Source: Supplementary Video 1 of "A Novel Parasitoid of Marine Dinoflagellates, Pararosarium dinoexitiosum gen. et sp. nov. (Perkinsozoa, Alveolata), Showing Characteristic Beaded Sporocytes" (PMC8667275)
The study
The authors isolated a parasitoid, Pararosarium dinoexitiosum (phylum Perkinsozoa), from Korean coastal samples, kept it in culture with a dinoflagellate host, and studied its morphology, development, host range and phylogeny. A parasitoid is a parasite that ultimately kills its host.

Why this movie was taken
It is part of the basic light-microscopy description of the parasitoid's development. It films parasitoid strain PAdin-LOHABE01 (label in frame) with the host Alexandrium pacificum; the paper's life-cycle work used host strain Ap-LOHABE05, inoculated with freshly formed parasitoid zoospores (the free-swimming infective stage) and kept at 20°C. Single panel, transmitted light, probably differential interference contrast; no stain or fluorescent marker is mentioned for the videos. The paper's videos were recorded at 200- and 630-fold magnification. The label reads "a three-day recording (450~8100x)", apparently the playback speed-up, so frame spacing in real time is not constant. No running clock or scale bar is visible in the two frames checked.

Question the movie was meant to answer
What happens to the host cell and the parasitoid over the recording, in what order, and where does each change take place?

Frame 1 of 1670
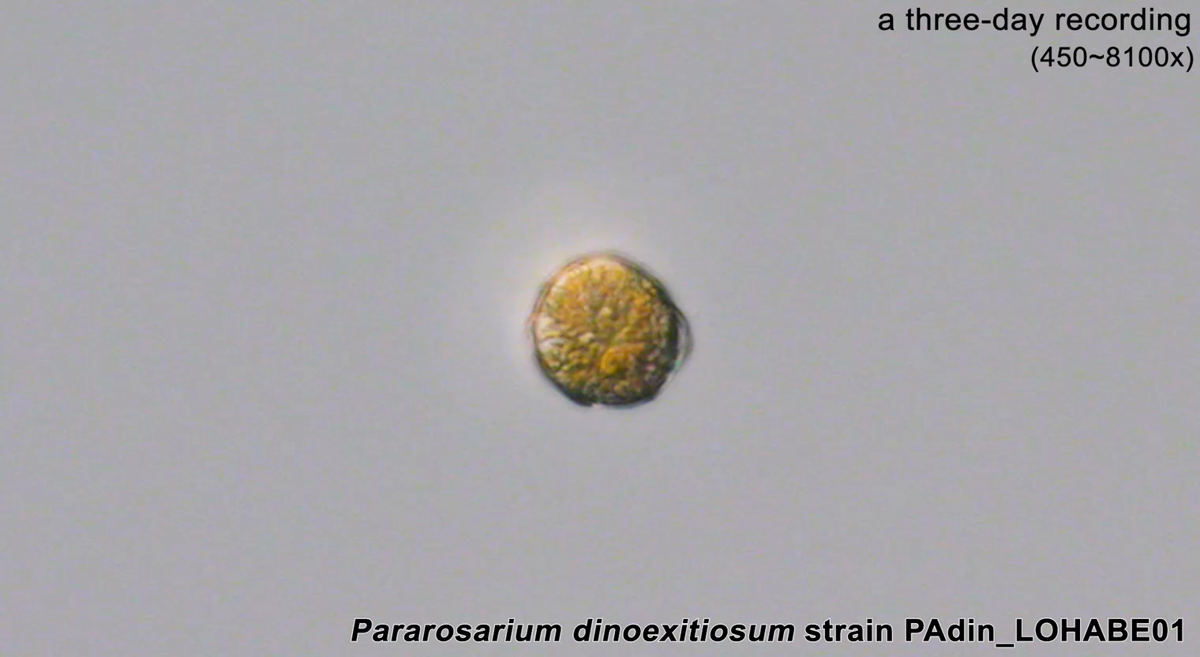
The system is a single *Alexandrium pacificum* cell, the host in which *Pararosarium* is expected to develop. A healthy *Alexandrium* is a photosynthetic swimmer: a cellulose-plated theca armours the cell, two flagella drive it, and pigmented plastids surround a large nucleus with permanently condensed chromosomes. In other perkinsozoan parasitoids of dinoflagellates, a small zoospore enters the host, grows as a feeding trophocyte by digesting host contents, then becomes a sporangium that divides into new zoospores. The recording tests how that sequence runs here, and which steps happen inside or outside the host covering.

At the start, the host still holds most of its contents. Densely packed pigmented material, probably plastids, fills the cell and seems to radiate from the centre, so bulk digestion is not evident. A thin layer stands away from the protoplast along one flank, probably theca or outer membrane; this could be an early sign of infection, but also handling stress or normal shedding of the theca (ecdysis). A rounded, denser pigmented body lies off-centre, possibly a host accumulation body. No free zoospore or distinct trophocyte is visible, so infection cannot be confirmed from this frame; a young parasitoid could be hidden beneath the plastids.

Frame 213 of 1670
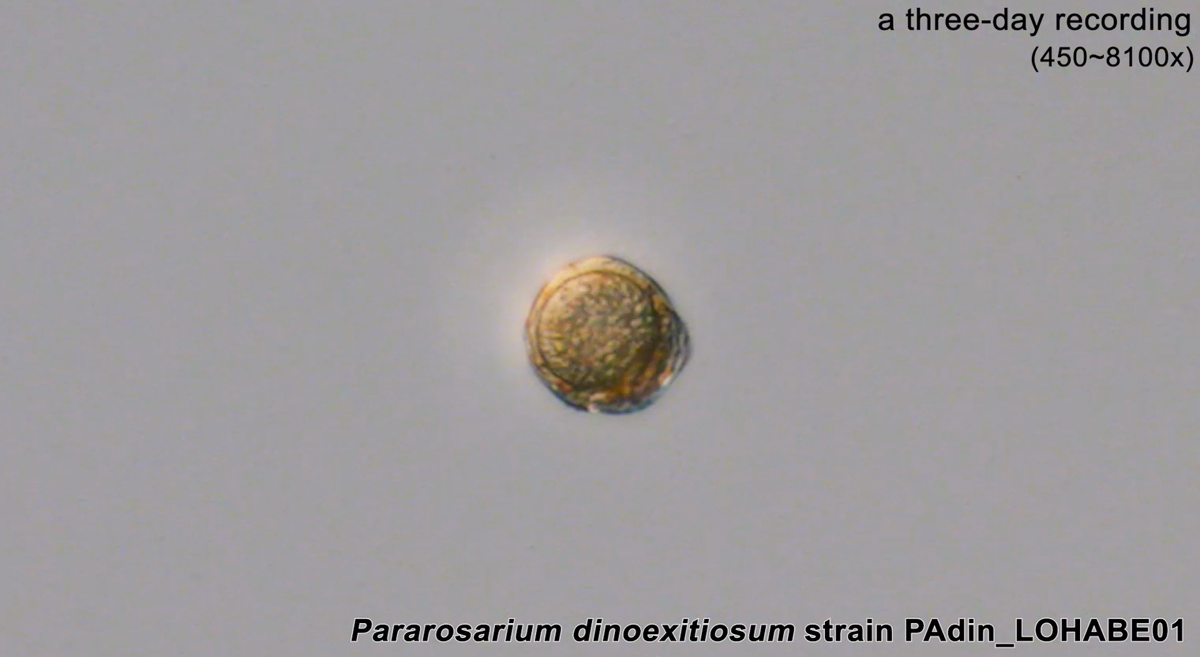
The parasitoid is now consuming the host from inside. A rounded body, almost certainly a *Pararosarium* trophocyte, emerges among the plastids and enlarges, first edged by a crescent of host pigment. The host's plastid mass then breaks into darker, reddish-brown clumps around a granular centre, leaving paler cytoplasm at the margin. This fits digestion of the plastids and conversion of host material into parasitoid biomass, although enzyme action itself is not visible.

Late in the interval, a smooth contour sharpens around the granular body, which now occupies most of the host; pigmented remnants persist mainly along one flank. The contour could be the surface of a mature trophocyte or an early sporangium wall, though a focus change may sharpen it. No division is visible yet.

The host covering barely changes in size, so growth so far is internal replacement. This supports the infection left open earlier; because no zoospore entry was seen, it probably preceded the recording.

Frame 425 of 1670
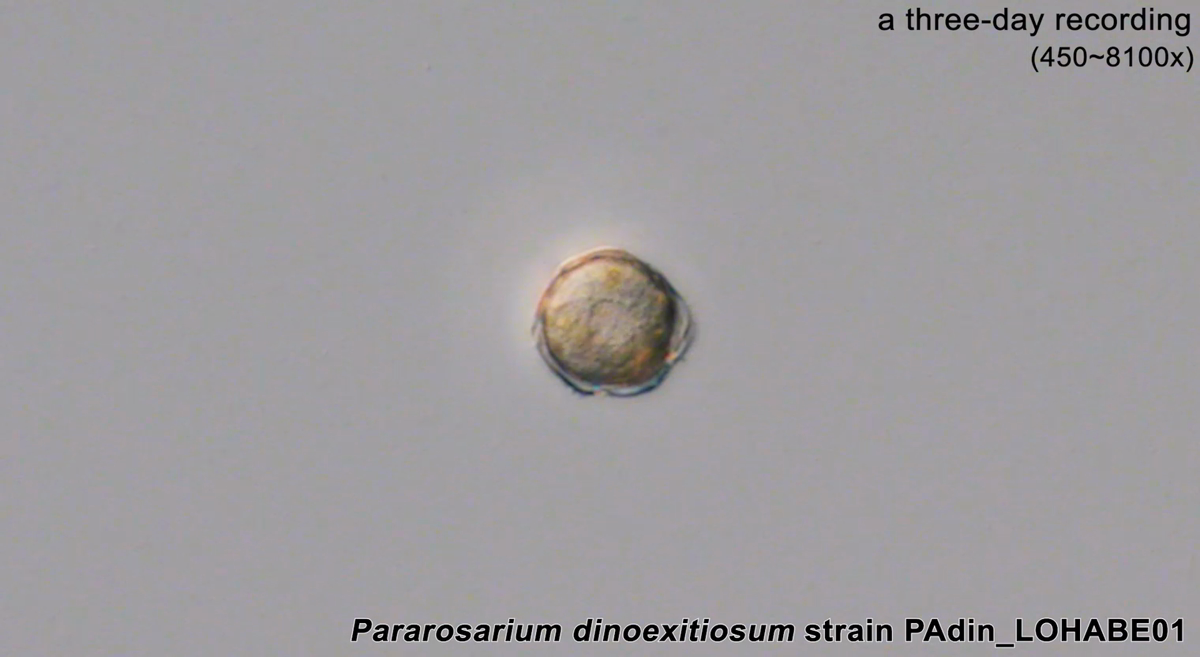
The parasitoid finishes taking over the host's interior and begins to reorganise its own contents. The rim of pigmented host material that still surrounded it thins and then disappears fairly early, leaving one rounded body almost filling the covering. Clear gaps and empty folds now separate this body from the host covering, which suggests that most of the host cytoplasm has been consumed and the theca is little more than a shell. One orange-brown remnant persists along the same flank, probably undigested pigment.

More slowly, the body pales and its coarse granules become finer, consistent with ingested plastid material and reserves being broken down. A smooth, round outline finally appears near its centre, perhaps a vacuole or nucleus, though it could be a surface feature. The earlier contour expanded outward rather than staying fixed, so it was more likely the trophocyte's surface than a sporangium wall. No division or exit is visible yet.

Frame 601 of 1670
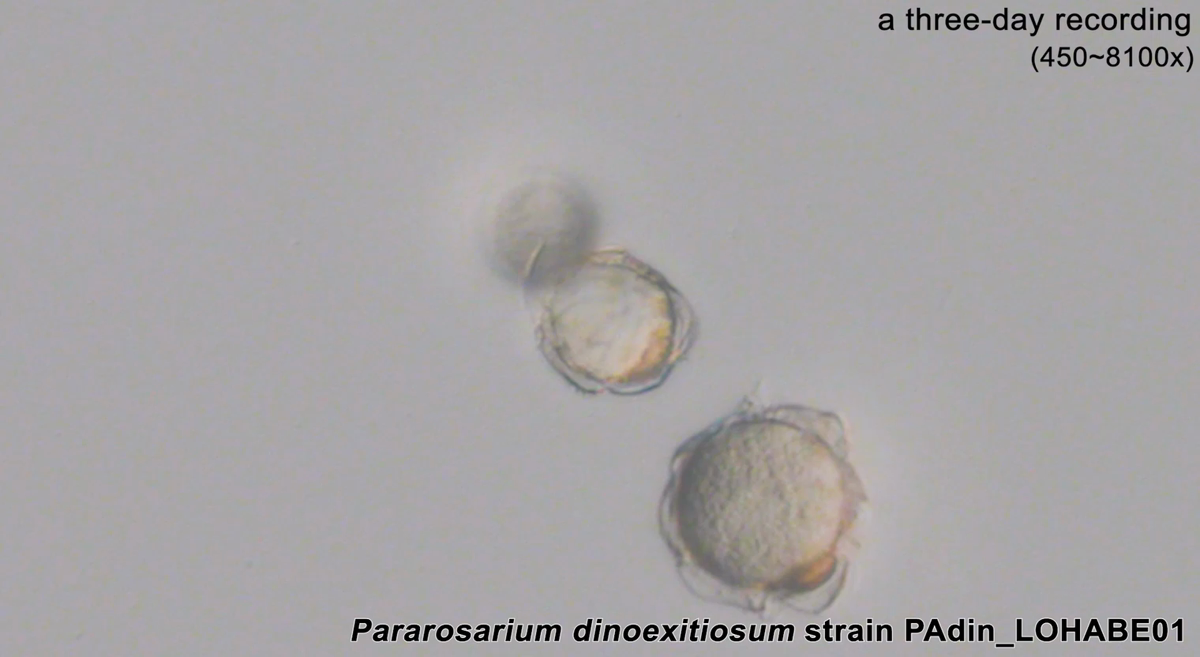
The parasitoid leaves the spent host, carrying its development outside. First its contents coarsen again and the central outline fades, so that outline was not a lasting structure. The parasitoid then pushes toward one side, lifting the host covering, and a pale bulge emerges through a gap there. The bulge swells gradually into a vesicle joined by a narrow neck to the granular body still inside; the rest then follows much faster, pulling its rounded rear away from the far wall and through the opening. During this quick phase a clear space with a sharp edge opens inside the outer lobe, perhaps a vacuole. By the end the shell is nearly empty and a granular sphere lies beside the exit, blurred because it sits outside the focal plane.

Internal pressure acting on a locally weakened wall probably drives this transfer, although playback speed may also change here. Orange-brown material remains in the shell, so undigested residue is apparently left behind. The emptied cavity keeps a smooth lining, perhaps a parasitoid wall. Individual zoospores are not resolved.

A second infected host, swollen with a finely granular body, fades in at a fixed position while the first fades out. This is a dissolve between two recordings, not a cell drifting in, so the two parasitoids must be read as separate individuals.

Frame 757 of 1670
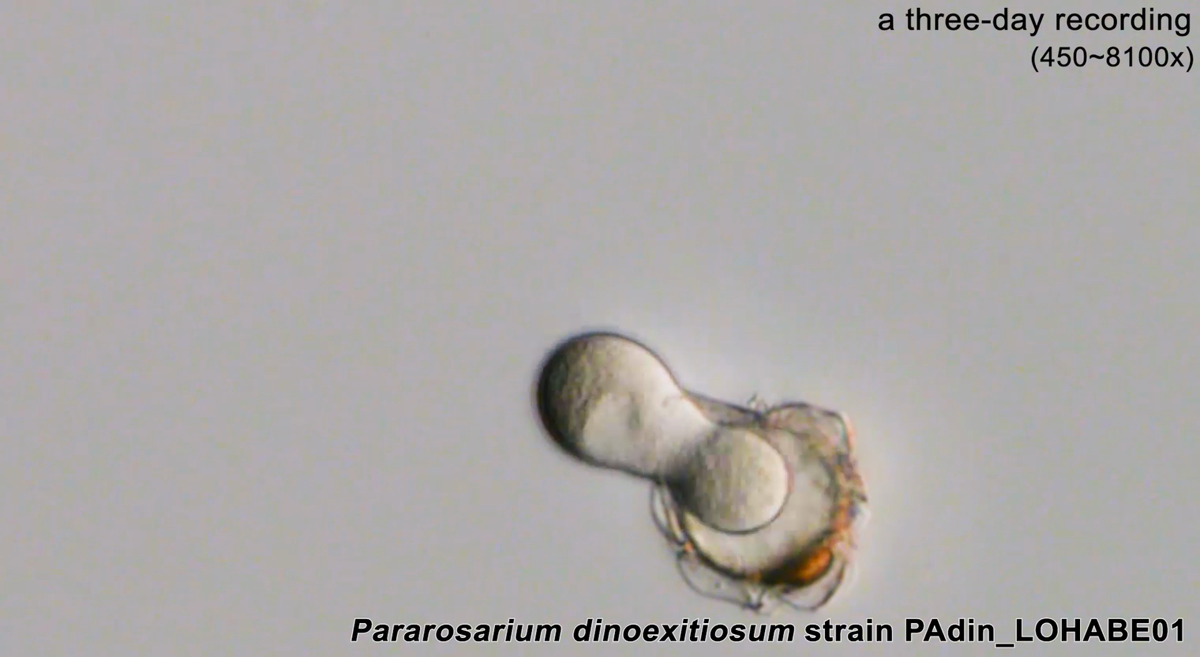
The parasitoid repeats its exit here in a second host, passing out as one continuous body rather than a swarm of loose zoospores. It sits quietly as a granular sphere, then presses against one flank of the host covering, bulges through and narrows at the opening. As in the first host, a gradual bulge is followed by a sudden transfer. By the end it is dumbbell-shaped: a large lobe outside, and a smaller lobe inside whose smooth, rounded rear has pulled away from the cavity.

As the bulge grows, a clear area opens in the granular contents, and a large pale space then occupies much of the outer lobe and neck. A clear space also opened in the emerging body of the first host, so it is probably a regular part of the exit. It may be a swelling vacuole, with water uptake helping to push the body out, though pressure was not measured. A smooth lining and orange-brown residue stay behind, so the parasitoid probably sheds an outer wall with its waste.

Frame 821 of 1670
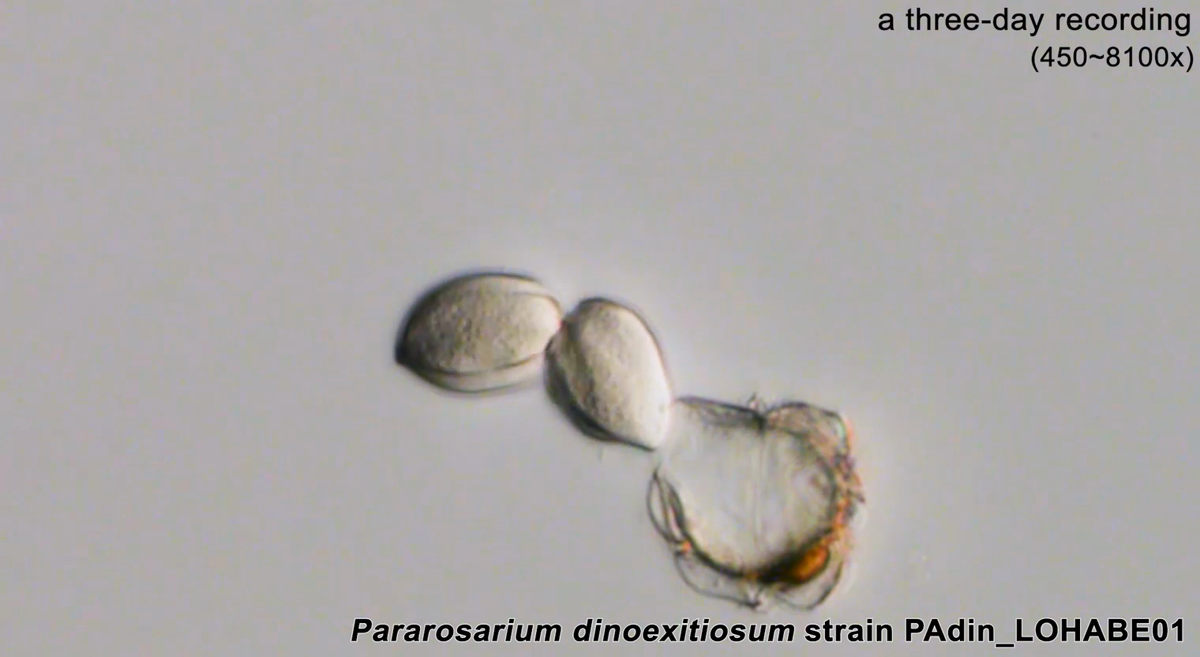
The parasitoid completes its exit and makes its first visible division outside the host, answering where cell multiplication begins. The inner lobe slides through the opening, and the whole body rounds into one granular sphere just beyond it. The pale space shrinks to a cleft and then vanishes, so it was transient; if it was a vacuole, it probably emptied or its contents were redistributed once the squeeze through the opening ended.

The sphere then cleaves into two similar cells joined at a narrow contact. Together they hold about the same apparent volume as the sphere, as expected of division fuelled by material already taken from the host. Nuclear division is not visible and may have come earlier.

Both daughters next elongate and become pointed, and each acquires a second contour along one side. This may be a further division with sisters overlapping in depth, or a loose outer layer. The spent shell stays empty, with its orange-brown residue.

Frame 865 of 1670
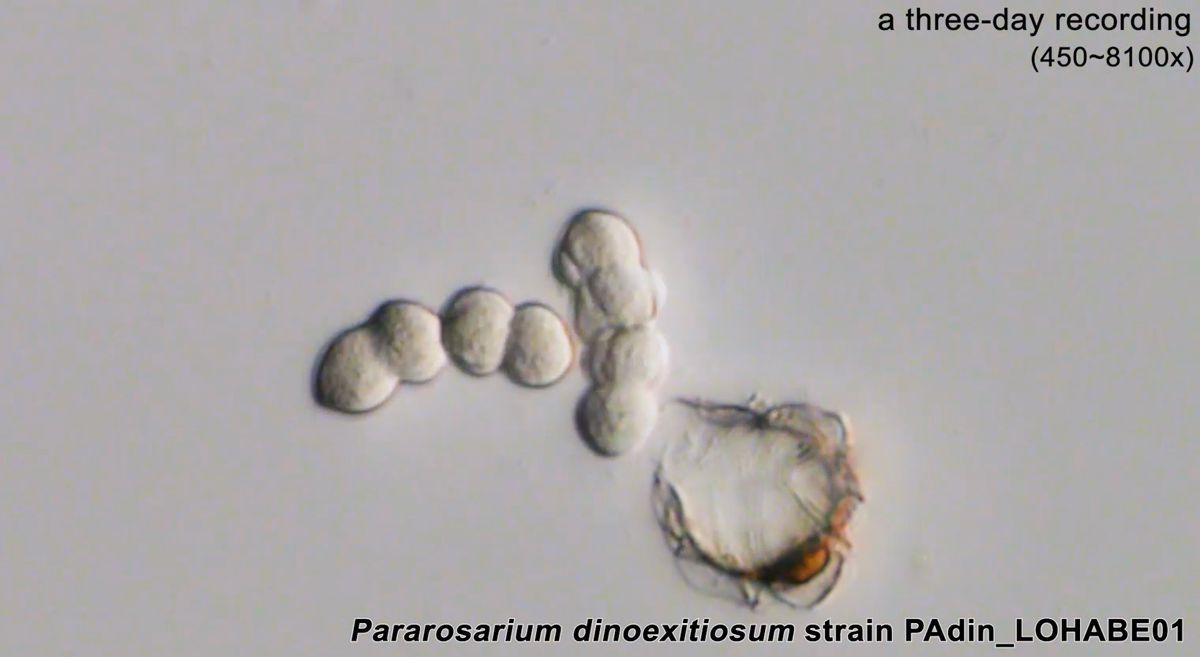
The parasitoid multiplies outside the host by synchronous binary fission, going from two cells to four and then to eight. Each round follows the same cycle: the daughters round up, stay rounded for a while, elongate into pointed, lens-shaped cells with a lengthwise contour, and then split almost together. Such synchrony suggests the cells still share the division timing of the parent sphere. Each generation is smaller, consistent with cleavage without growth; nuclear division is not visible.

The furrow runs across each lens, not along it. A waist forms at mid-length and cuts the lengthwise contour in two, and each daughter briefly keeps half of it. The contour is therefore probably a surface groove or fold that accompanies elongation rather than the plane of division. Dividing across the long axis leaves sisters end to end, which explains the bead-like rows.

At the four-cell stage, the pair beside the shell swings so that its outer daughter turns away from its former neighbour. By eight cells there are two rows of four meeting near the middle of one row, so the colony may already be two strands, one from each of the first two cells.

The spent shell contributes nothing further; its lining briefly wrinkles, and the residue remains. No flagella or swimming zoospores are visible yet.

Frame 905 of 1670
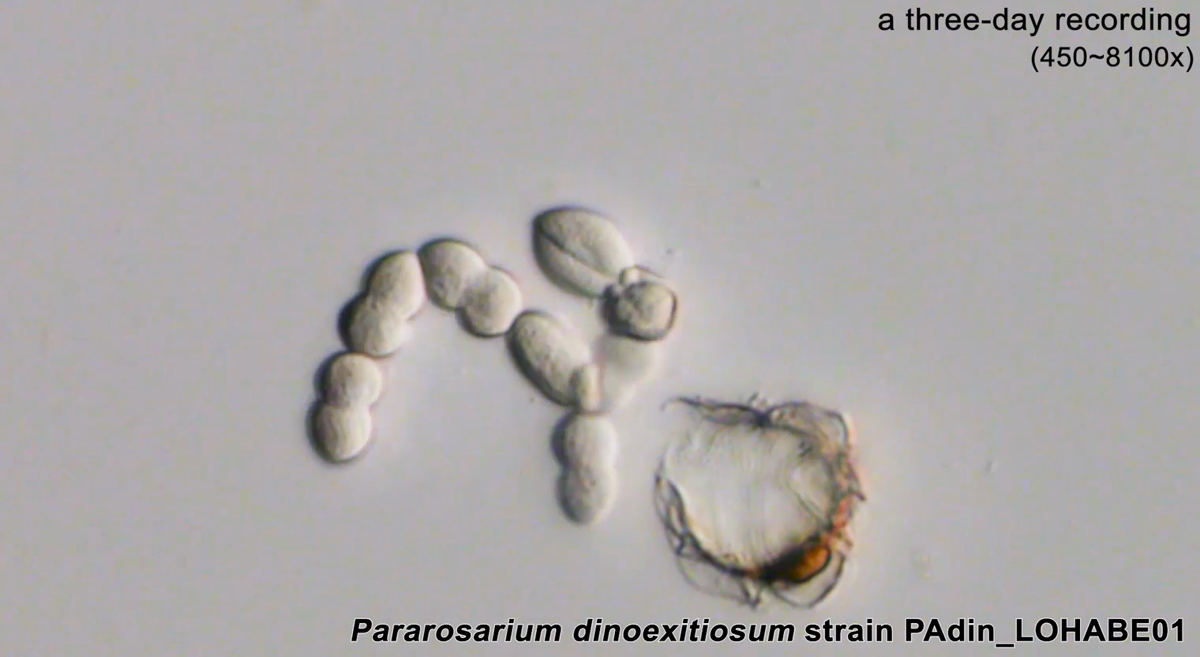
The parasitoid runs a third round of fission outside the host, moving from eight cells toward sixteen, but synchrony is now loosening. All eight cells first round up into beads, then stretch into lenses touching mainly at their tips, which pushes the outer row into an arch. They hold that form for much of the interval before several constrict almost at once. Four cells have become pairs, while the uppermost and a central one remain lens-shaped; the overlapping pair cannot be scored. Small timing differences between lineages probably accumulate with each round.

The lengthwise contour again appears before division, but the cells that split do so at a waist across their middle, leaving sisters end to end along the parent's axis. Adhesion at the tips keeps each row intact; nothing visible shows whether this is a retained envelope, a bridge or glue. The free-swinging shell-side row and the arched row cross at one junction, where a small rod-like piece is probably a cell tip seen edge-on through its neighbour. Still no flagella are visible.

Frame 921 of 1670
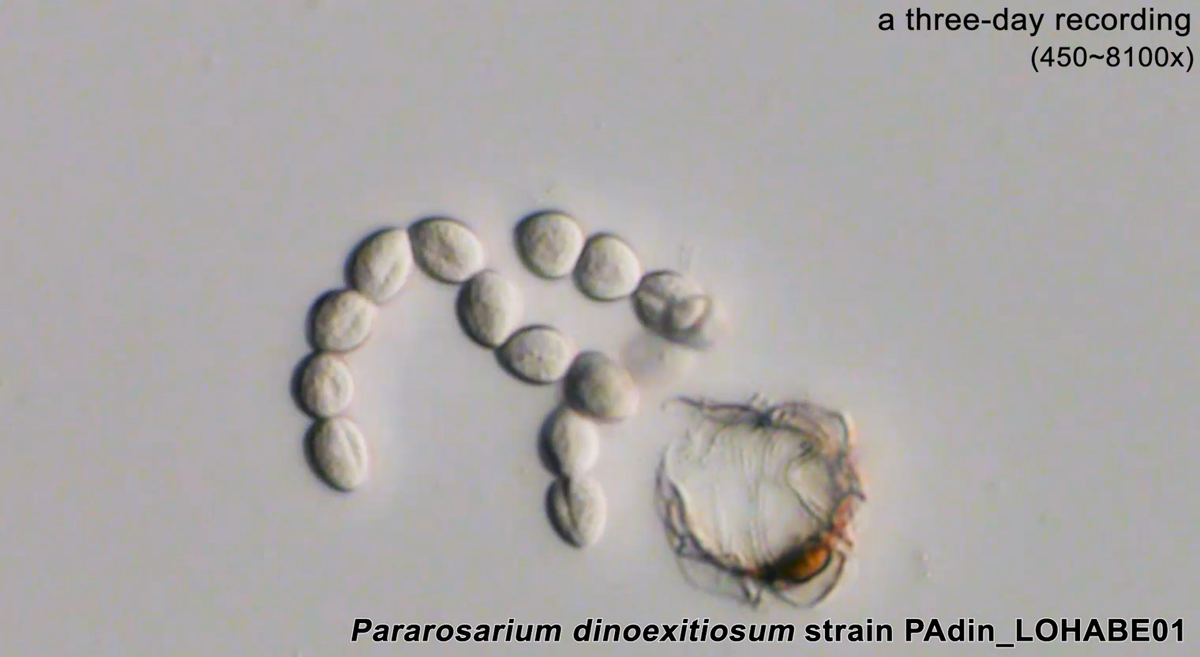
The parasitoid completes its third round of fission, bringing the colony to about sixteen cells, and most cells promptly begin a fourth. The central lens splits first. The uppermost follows later and shows the mechanism clearly: its lengthwise groove fades at mid-length as a waist closes there, a remnant of the groove persists in one half, and the two halves round up end to end. Fission is therefore across the long axis, and the groove is not the furrow. Twelve cells can be counted; the overlapping group is too blurred to score.

The arched row now holds eight countable cells, as expected if it descends entirely from one of the first two cells. The uppermost pair, the overlapping group and the two cells near the shell form the other row.

After a brief rounded stage, cells along the arch elongate and gain pale lengthwise grooves, clearest at its free outer end and at the free end near the shell. The latest-born pair remains rounder and ungrooved, so a delay in one division carries into the next, as expected if each lineage now keeps its own cycle. No flagella are visible.

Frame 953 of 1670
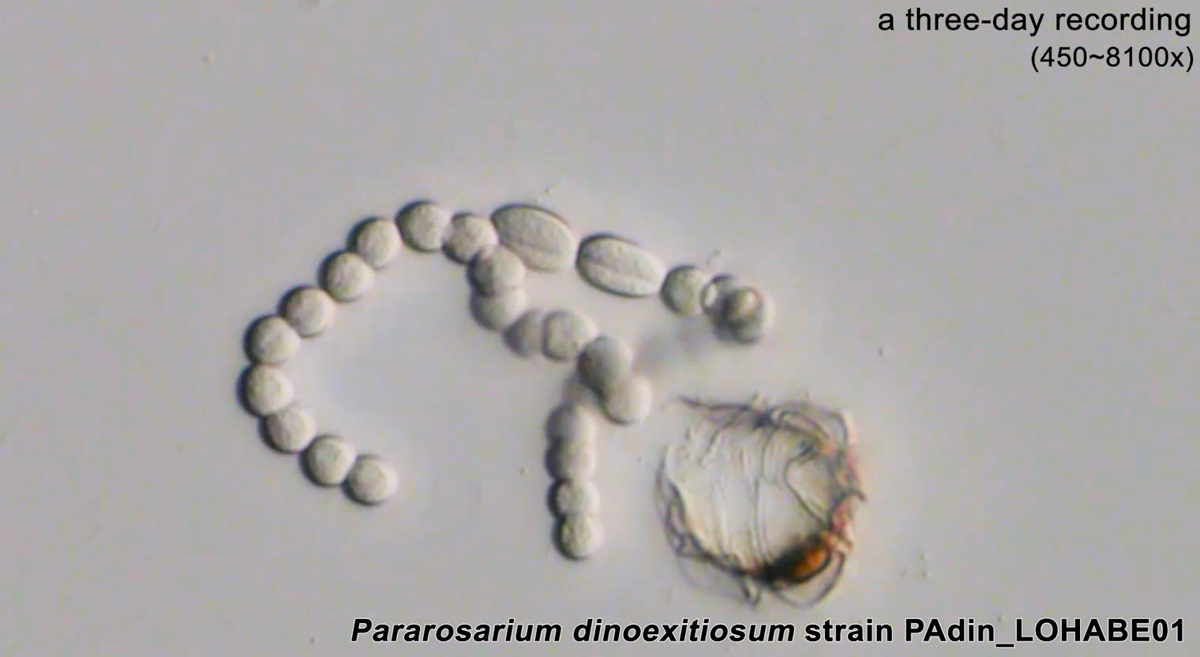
The parasitoid carries most of its chain through a fourth fission round, heading from about sixteen cells toward thirty-two. The grooved cells first lengthen slowly into pointed lenses while staying joined at their tips, and then split abruptly. All five cells of the outer arm become ten round beads, and the lower free end divides at about the same time. The cells between these arms follow slightly later. About twenty new daughters can be counted, but the overlapping cells at the far end cannot be scored reliably.

The pair born last in the previous round is still two grooved lenses. This supports the idea that each lineage carries its own delay forward, probably through an independent cell cycle. The daughters are again smaller than their parents, as expected of cleavage without feeding.

Each pair of end-to-end sisters takes up more length than its parent, so division lengthens the outer arm and curls its free end inward. The chain's adhesions hold throughout. No flagella or swimming are visible.

